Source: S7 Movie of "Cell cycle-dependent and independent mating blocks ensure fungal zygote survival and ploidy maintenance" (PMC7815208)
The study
The authors use long-term imaging and flow cytometry of Schizosaccharomyces pombe mutants to ask how the meiotic regulators Mei3 and Mei2 act in zygotes and in diploid cells.

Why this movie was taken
Mi and Pi are mating-type-specific factors that together form a transcription complex whose main target is mei3, an inducer of meiosis. Here diploid h+/h- cells lacking mei3, with mating-type switching prevented (H1Δ17), are shifted to nitrogen-free medium. Top row: Pi wild type; bottom row: Pi deleted. Left column: DIC (cell shape); right column: Mi tagged with sfGFP, shown in grey and apparently inverted (darker means more signal). Single z-plane, wide-field, 60x or 100x objective. The printed clock runs from 00:00 to 19:10 hr:min over 116 frames, so about 10 min per frame. Scale bar 5 µm. The authors added coloured arrowheads to some frames.

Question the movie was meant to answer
When and where in the cell is Mi-sfGFP seen during starvation, how does this relate in time to any change in cell shape, and does it depend on Pi?

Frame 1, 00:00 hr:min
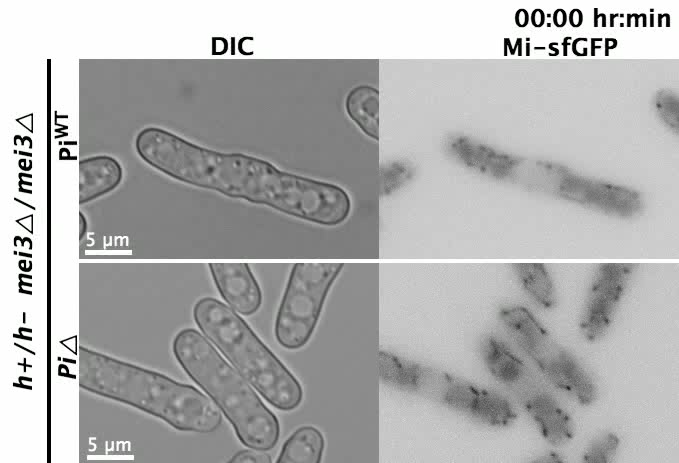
These are diploid fission yeast carrying both mating-type programmes, so one nucleus can express Mi (from the h- allele) and Pi (from h+). In wild type, nitrogen loss relieves the block on sexual differentiation and pheromone signalling boosts the mating-type genes. Mi and Pi then act together in the nucleus to switch on mei3, and Mei3 inhibits the Pat1 kinase, freeing Mei2 to start meiosis. Without mei3 these diploids cannot take that route, so the movie can follow what Mi does when its main output is missing, whether starved cells respond in other ways such as changing shape, and whether Mi needs its partner Pi to appear or to enter the nucleus.

At time zero the cells still look vegetative: the rods have rounded ends, with no mating projection or spores, and the long PiWT cell is only slightly uneven along its middle. Neither genotype shows nuclear Mi-sfGFP. The mid-cell zone, where the nucleus normally sits, is paler than the cytoplasm in the PiWT cell and several PiΔ cells. The faint haze, peripheral dots and short threads occur in both genotypes and are probably autofluorescence, perhaps partly mitochondrial, rather than Mi, though an untagged control would be needed to settle that.

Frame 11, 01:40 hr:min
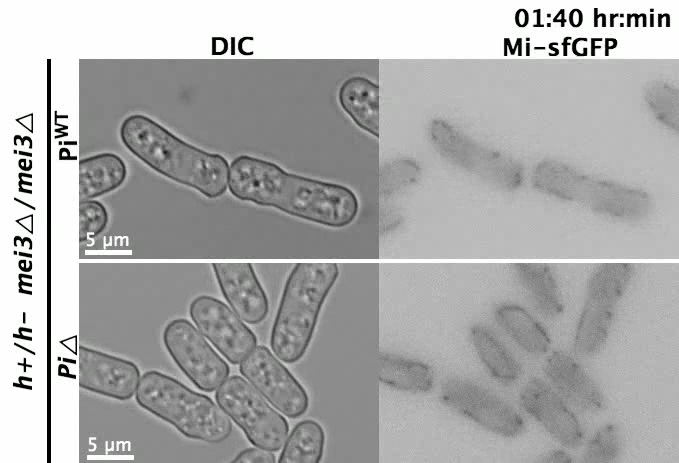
Both genotypes finish cell division before any sign of mating differentiation, and the first divisions were under way almost as filming began. In the long PiWT cell the pale mid-cell zone gives way to two pale zones about 10 µm apart between 00:00 and 00:10, as expected when a nucleus divides; a septum shows by 00:20 to 00:30 and the daughters part by 01:00. A long PiΔ cell follows nearly the same course (septum by 00:40, apart by 01:10), and two PiΔ neighbours with septa at 01:00 split by 01:30 and 01:40. The earliest of these cells were probably committed before the shift, although lowered TORC1 signalling does advance mitosis at reduced size in other work (PMC5342193). The parents elongate little, so division yields shorter cells.

The cytoplasm becomes coarser in DIC, probably through starvation-driven remodelling of vacuoles and lipid stores. No nuclear Mi appears, and no cell makes a mating projection. The haze and dots fade in both genotypes, supporting autofluorescence, which probably bleaches or falls as metabolism changes. Pi therefore makes no visible difference yet.

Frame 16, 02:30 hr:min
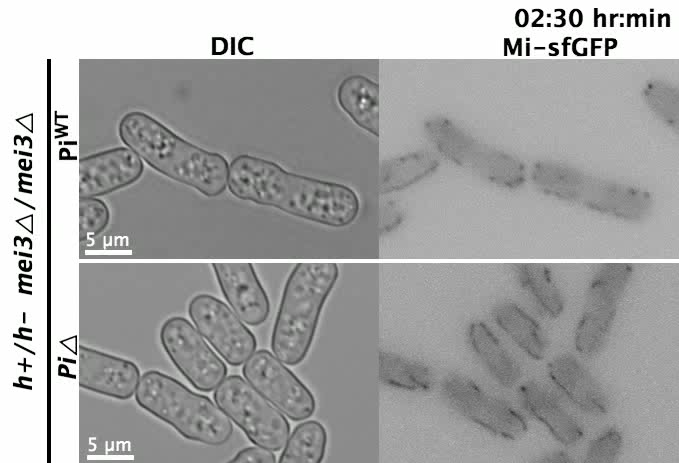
The cells of both genotypes show no visible sexual response yet. None of the fully visible cells divides or extends a projection, and the daughters keep nearly the same length. They may be arresting in G1 or preparing to divide again, since starved fission yeast typically divide twice without growing before they arrest (PMC9820488); DNA content is not measured here. One PiWT neighbour does advance against the central cell, but mostly in a single jump between 01:50 and 02:00. That is too abrupt for tip growth, so it was probably pushed, perhaps by a division out of view.

Mi still does not accumulate in any nucleus. Instead, the cortical threads and dots sharpen in both genotypes, most clearly in PiΔ. They run lengthwise beneath the cell sides, as fission yeast mitochondria do, so flavin autofluorescence remains likely. Their return shows that the earlier fading was not simply bleaching; metabolism or focus may contribute. The cytoplasm also stays granular, most clearly in PiWT, consistent with continuing vacuole and lipid remodelling.

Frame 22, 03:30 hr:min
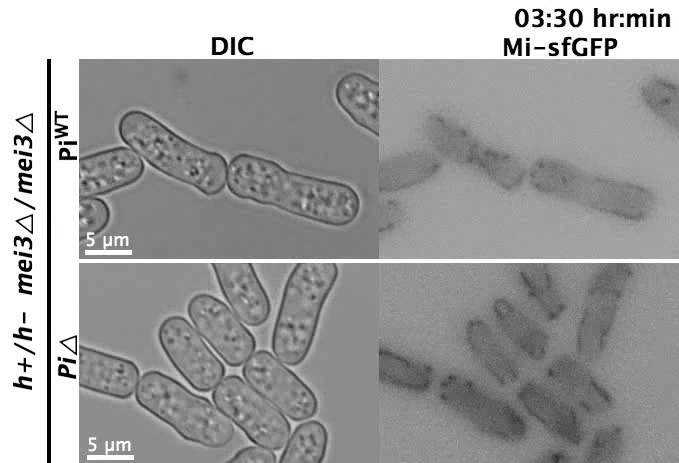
The cells of both genotypes stay undifferentiated: none separates, elongates or extends a mating projection, and Mi has not concentrated in any nucleus. In wild type, nitrogen loss must first raise Ste11, which then switches on the mating-type genes, so these cells may still be building up that regulator or waiting for pheromone signalling to strengthen it.

The left PiWT daughter is rearranging its contents. From 03:10 its threads gather toward mid-cell, and by 03:30 they cross the cell there, while its ends hold few. Mitochondria-like threads collecting at the middle may mean that the cell is preparing to divide again, although no septum is clear in DIC. In PiΔ the threads remain mostly near the cortex.

In PiΔ, the diffuse signal of the two leftmost cells is roughly a fifth stronger at 03:30 than at 03:00, while most neighbours are unchanged. The view is sharp again after the blur of 03:10 to 03:20, so this is probably not a focus effect and may be the first Mi, but a single frame cannot settle it.

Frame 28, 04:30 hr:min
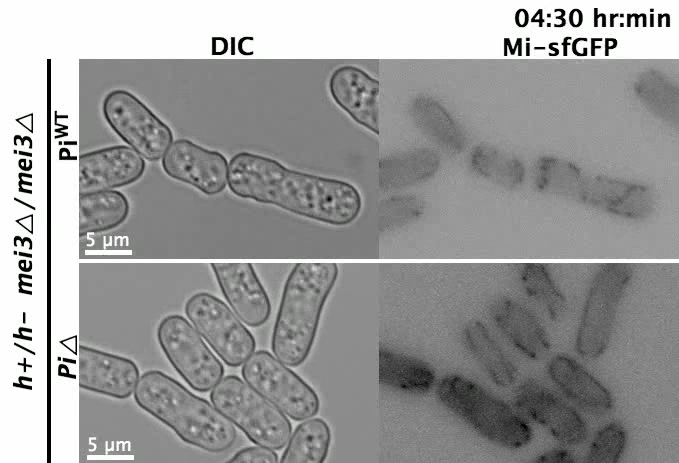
One PiWT cell completes a second starvation division: the left daughter of the earlier split separates into two short cells between 03:50 and 04:00. A gap in its fluorescence is already clear at mid-cell by 03:40, where its threads had gathered, so cytokinesis came before the visible separation. Dividing again with almost no growth fits the known nitrogen response, in which cells divide twice and shrink before G1 arrest (PMC9820488). Its sister and the visible PiΔ cells do not divide in this interval.

In PiΔ, the two leftmost cells and one central cell develop a diffuse signal that climbs steadily from 03:30 to 04:10 and persists, while several neighbours stay faint. This is probably the first Mi expression, spread through the cell without nuclear enrichment, as expected if a small protein lacks its nuclear partner. Changing autofluorescence remains possible. PiWT cells show no nuclear Mi, and neither genotype forms a mating projection.

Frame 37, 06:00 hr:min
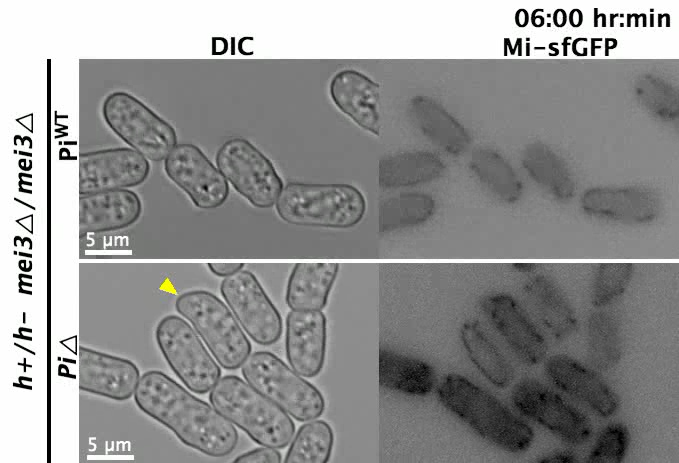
The PiΔ cells now show the first mating-like growth, although some cells of each genotype are still dividing. The arrowed PiΔ cell, marked from 05:00, lengthens from about 8.7 µm at 04:30 to 9.5 µm at 06:00 as its diffuse signal rises, mainly at its outer end. A neighbour that also gains signal lengthens by a similar amount, from 9.3 to 10.0 µm, whereas the faint cell beside the arrowed one stays at 8.8 µm. Growth therefore goes with the signal from cell to cell, which suits early polarised mating growth and real Mi expression better than autofluorescence, though I would still want the untagged control.

The diffuse PiΔ signal survives the brief focus loss at 05:20 and shows no nuclear enrichment. Pi is apparently not needed to make Mi, but may be needed to concentrate it in the nucleus.

The second PiWT sister also divides: its fluorescence is partitioned by 05:00 and its daughters hinge apart by 05:30. A long PiΔ cell has a septum by 05:40 and divides by 06:00, so starvation divisions are not synchronous. PiWT still shows no nuclear Mi.

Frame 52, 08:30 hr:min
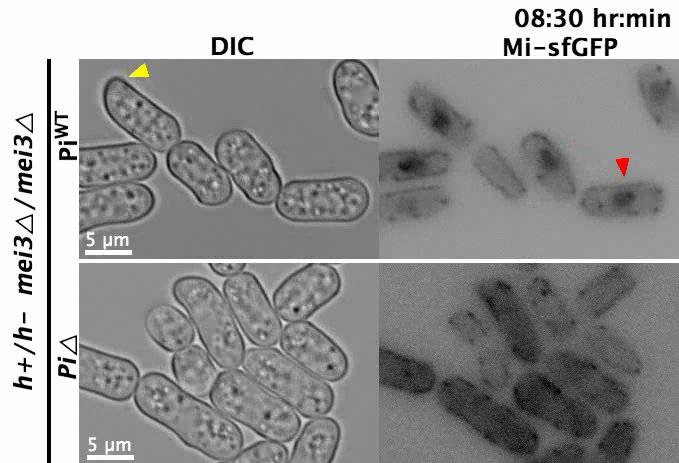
Mi now gathers in the nuclei of PiWT cells, which shows the role of Pi. A compact mid-cell focus, where the nucleus should lie, appears by 06:40 in both the central cell and the lower left-edge cell, by 07:10 in the upper-left cell, and by 07:40 in the rightmost and upper left-edge cells. Most foci then strengthen, unlike the shifting threads, but the lower left-edge cell's stays weak. In PiΔ, Mi stays spread through the expressing cells with no such focus. Pi probably holds this tiny protein in the nucleus by binding it together with DNA. The rows may be scaled differently, so I would not compare amounts.

The upper-left PiWT cell had been lengthening slowly, but speeds up around the time its nucleus fills, from 9.0 µm at 07:00 to 9.9 µm at 08:30, and its outer end narrows from about 08:00. This is probably early mating growth. The arrowed PiΔ cell grows more, from 9.5 to 11.1 µm since 06:00, so such growth does not need nuclear Mi.

Expression is uneven: one short PiWT cell remains without Mi, and a faint PiΔ cell divides between 07:20 and 07:40. Perhaps cells still cycling cannot yet activate Ste11, which CDK represses in other work (PMC11750111).

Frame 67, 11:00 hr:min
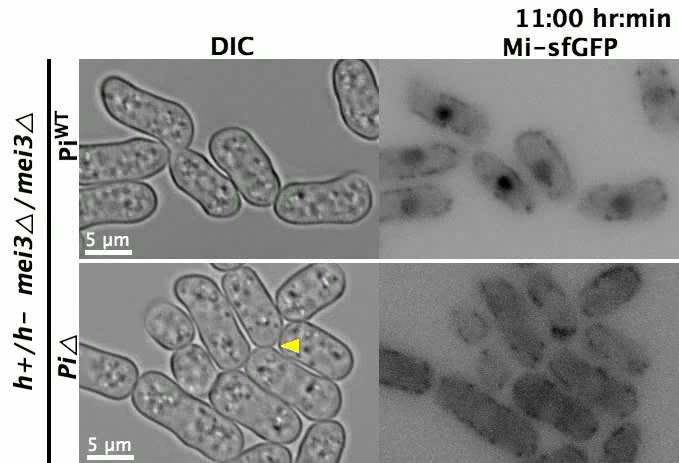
A late-responding PiWT cell now joins the mating programme, and the cells begin to grow toward one another. The short central cell that lacked Mi gains a faint nuclear patch at 09:10 to 09:20, which is a compact focus by 09:40 and stays, so its silence was a delay. The lower left-edge cell behaves differently: its early focus fades out by 09:20 and returns from 10:00, so nuclear Mi can come and go, or its nucleus can leave the single plane.

The rightmost PiWT cell again places nuclear Mi before bending: its outer end bulges to one side from about 08:40, an hour after its focus appeared. The upper-left cell lengthens to about 11.2 µm and bends, and its inner end now also grows, so that by 10:30 it meets the short central cell at a narrow neck. These touching ends look like a mating contact, but each cell keeps its own nuclear focus, so there is no sign of fusion. Such growth suits Cdc42-driven polarity redirected by pheromone, here probably prolonged because no Mei3 commits the cells to meiosis.

In PiΔ, the upper-right cell gains diffuse Mi, still with no nuclear focus. The newly arrowed cell lengthens from 8.6 to 9.3 µm as its own diffuse signal begins to rise, and a dark band forms near its arrowed tip by 10:00; that is not nuclear, and could be clustered mitochondria. The first arrowed cell stops near 11.4 µm.

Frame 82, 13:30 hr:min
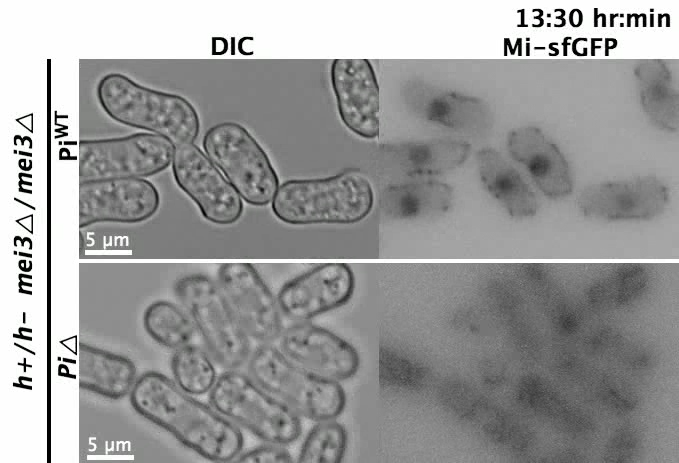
The PiWT cells now hold Mi in their nuclei for hours without progressing: none forms spores or divides, as expected when Mi and Pi can assemble but cannot induce Mei3. Nuclear levels are out of step between cells. The central cell and the lower left-edge cell keep or slightly strengthen their foci, while the upper-left, short central and rightmost cells lose roughly half of theirs between 11:50 and 13:30; the dip in all cells at 13:10 is defocus. Such independent trends argue against a simple focus shift or bleaching, so Mi may turn over, though nuclei could also leave the plane. The upper-left and short central cells stay pressed together at their neck with separate nuclei, while the central cell reaches about 10 µm from 8.4 µm when its nucleus first filled. Slow growth thus continues alongside nuclear Mi.

In PiΔ, Mi remains diffuse in the in-focus views at 11:30, 12:20, 13:00 and 13:20, with no nuclear focus; the vague patches between them, including at 13:30, reflect defocus. The second arrowed cell is a late responder here: its diffuse signal rises and it lengthens from 9.3 µm at 11:00 to about 10.4 µm by 13:20, so late growth also proceeds without nuclear Mi. The band near its tip condenses into a persistent spot, which weakens my mitochondrial guess; it could be an aggregate or vacuolar material.

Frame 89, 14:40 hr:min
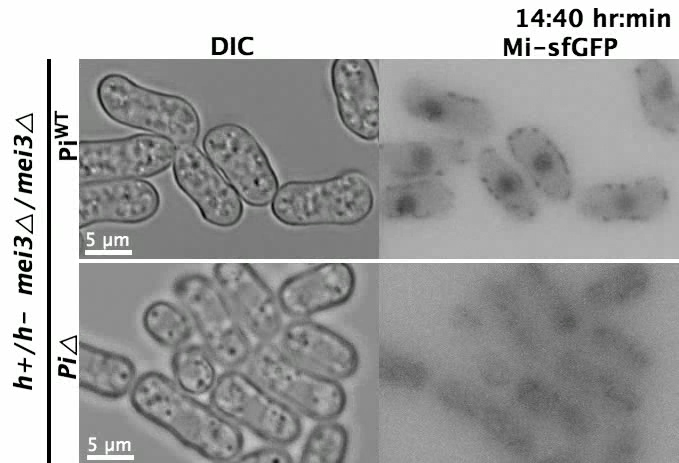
The system is close to steady: the PiWT cells still hold Mi in their nuclei, yet none divides, sporulates or clearly extends further. This fits a block downstream of the Mi-Pi complex, which can assemble but has no *mei3* to switch on.

Nuclear Mi still varies within cells. The upper-left cell regains a compact focus by 14:20 to 14:30, while the short central cell weakens slightly from its 13:30 level. The rightmost cell keeps a faint nuclear patch. The recovery weakens my suggestion that Mi is steadily turning over in early responders; changing expression or nuclear movement through the single plane could both contribute.

In PiΔ, the two sharp views, at 14:10 and 14:20, again show Mi spread through the cells, unequally between neighbours, with no nuclear focus. After more than ten hours of diffuse signal, absence of Pi looks like a lasting failure to concentrate Mi rather than a delay. The spot near the once-arrowed tip persists; that cell's far end now lies at the edge of the view, so its growth can no longer be judged.

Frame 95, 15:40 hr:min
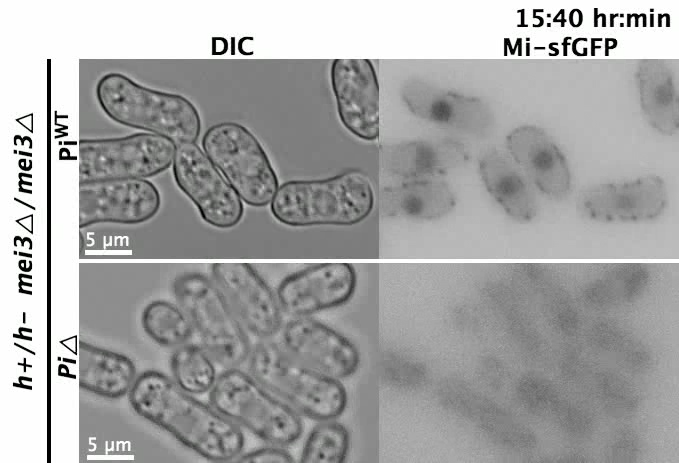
The mating programme stays stalled in both genotypes. The PiWT cells keep Mi in their nuclei but do not divide, sporulate or measurably extend. The upper-left cell holds a strong nuclear focus throughout, so its earlier recovery was real enough to last. The rightmost cell's nuclear patch instead becomes barely distinguishable from its cytoplasm by 15:30 to 15:40, although its cortical dots remain sharp. That argues against gross defocus, but its nucleus may still sit off the imaged plane.

The PiΔ cells give clear views at 15:20 and 15:30. Mi fills them almost evenly, with neither a nuclear focus nor a zone that excludes it. Mi therefore probably enters the nucleus without Pi but is not retained there, although out-of-focus blur could hide a weak exclusion. Mi-sfGFP is small enough to diffuse through nuclear pores, so Pi more likely anchors it, perhaps on DNA, than imports it. The diffuse signal is also fading: its excess over the two faint small cells has about halved since 08:30, through bleaching, lower expression or both. The spot near one cell tip persists.

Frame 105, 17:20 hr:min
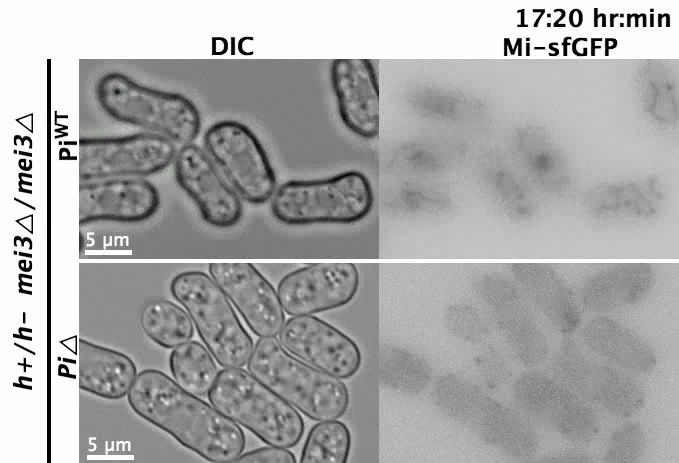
The arrest holds in both genotypes: starved cells keep Mi, but none divides, sporulates or clearly extends. In PiWT, Mi remains nuclear through 17:10. The upper of the two left-edge cells has a more distinct focus from 16:20 to 16:30, while its lower neighbour's weakens slightly, so neighbours still vary independently. The blurring of the foci at 17:20 is probably defocus rather than Mi loss, because the same happened at 16:10 and nuclei were clear again by 16:20. The upper-left and short central cells remain in contact with two separate nuclei, so they still show no sign of fusion.

At 17:20 the rightmost cell shows a thread network where it had peripheral dots. The dots are probably cross-sections of cortical tubules, seen lengthwise when the plane nears the cell surface. This fits mitochondria.

The PiΔ cells are in good focus at 16:20 and 17:20, and Mi still fills them unequally without a nuclear focus, while their ends remain rounded. Lasting expression without Pi therefore does not restore nuclear concentration.

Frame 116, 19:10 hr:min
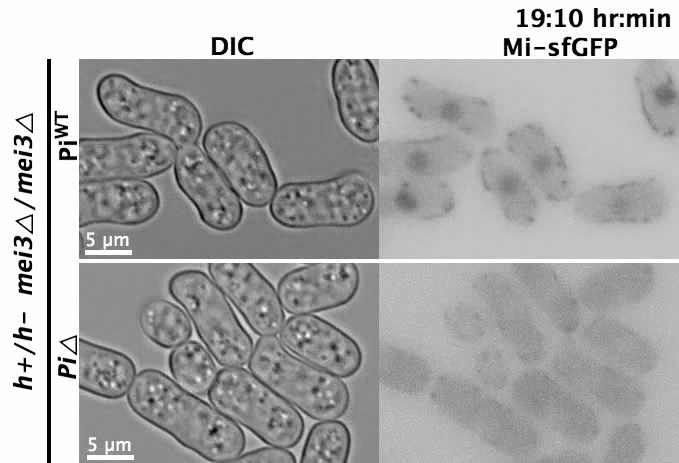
The system ends the movie in the same arrest, with Mi expressed but meiosis not started. In PiWT, compact nuclear foci are back by 17:40, so their blurring at 17:20 and again at 18:10 and 18:50 was defocus. The rightmost cell shows a clear nuclear focus in the sharp frames from 17:40 to 18:30 that weakens again by 19:10, so its near-disappearance at 15:40 was not lasting Mi loss. No cell divides, sporulates or clearly extends. The bent shapes and the neck between the upper-left and short central cells persist, with two separate nuclei, as expected if Mi and Pi can assemble but have no *mei3* to induce.

In PiΔ, the cells are in focus at 19:00 and 19:10, with Mi still evenly spread and no nuclear focus. Two small cells remain faint, showing mainly dots. They serve as a rough internal control: the dots are probably autofluorescence, while the even signal in their neighbours is probably Mi. That signal, like the PiWT foci, is now well below its peak, so late differences between cells are less secure.

Pi is thus dispensable for Mi expression but needed to concentrate it in the nucleus, probably by anchoring it on DNA. In the clearest PiWT cells, that concentration preceded the bending of the tip, though slow lengthening had begun earlier.

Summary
In starved wild-type diploids, Mi and Pi switch on *mei3*, which triggers meiosis. Without *mei3*, these cells first divided into shorter cells (01:00–01:40, with later divisions to about 07:40), then began mating differentiation but never sporulated. In PiWT, Mi concentrated in nuclei from 06:40, with a late responder joining at 09:10–09:40. Polarised growth followed: the upper-left cell's outer end narrowed from about 08:00, the rightmost cell bent from 08:40, and by 10:30 the upper-left and short central cells met at a mating-like neck without visible fusion. Nuclear Mi fluctuated but persisted to 19:10 without division or spores, as expected if the complex forms but lacks its meiotic output. In PiΔ, diffuse Mi rose from 03:30–04:00 and stayed unconcentrated, while the first arrowed cell lengthened by about 2.7 µm between 04:30 and 10:00. Pi is therefore needed to concentrate Mi in the nucleus, probably by anchoring it on DNA, but not for Mi expression or for mating-like growth.

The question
The movie answers partly. Localisation is clear: PiWT cells place Mi in the nucleus from 06:40 (obvious at 08:30, lasting to 19:10), whereas PiΔ cells keep it diffuse (08:30, 15:20–15:30, 19:10). Timing depends on what counts as a shape change. In two PiWT cells nuclear Mi preceded narrowing or bending of the tip by about an hour (upper-left 07:10 to 08:00; rightmost 07:40 to 08:40), but slow lengthening had started earlier. In PiΔ, diffuse Mi and lengthening rose together in both arrowed cells (from about 05:00 and about 10:00). Nuclear concentration is thus apparently not required for growth. Few cells, one focal plane, no nuclear marker or untagged control, falling signal late on and possibly different display scaling limit precise onset times and comparison of amounts.

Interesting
1. The PiWT sisters separated by 04:00 concentrated Mi about two hours apart (07:10 and 09:10–09:40), although mating-type switching was prevented. They may differ in inherited Ste11, CDK activity or exposure to pheromone. The delay is clear; its cause is unknown. Tracking many sister pairs with Ste11 and cell-cycle reporters would test this.

2. Two small PiΔ cells born of the late division at 07:20–07:40 stay faint to 19:10, and their mother was already faint and not lengthening from 04:10 while neighbours gained Mi and grew. Continued cycling, with CDK activity holding Ste11 down, could explain both. Confidence is low, with one family. Correlate last-division time with Mi onset, and inhibit an analogue-sensitive Cdc2.

3. The lower left-edge PiWT cell had one of the first nuclear foci (06:40), lost it by 09:20 and regained it from 10:00, while its neighbours kept theirs. Mi may be made in pulses, or the nucleus may have left the single plane. Confidence is moderate that the focus vanished and low on the cause. Z-stacks with a nuclear marker and a Pi reporter would separate the two.

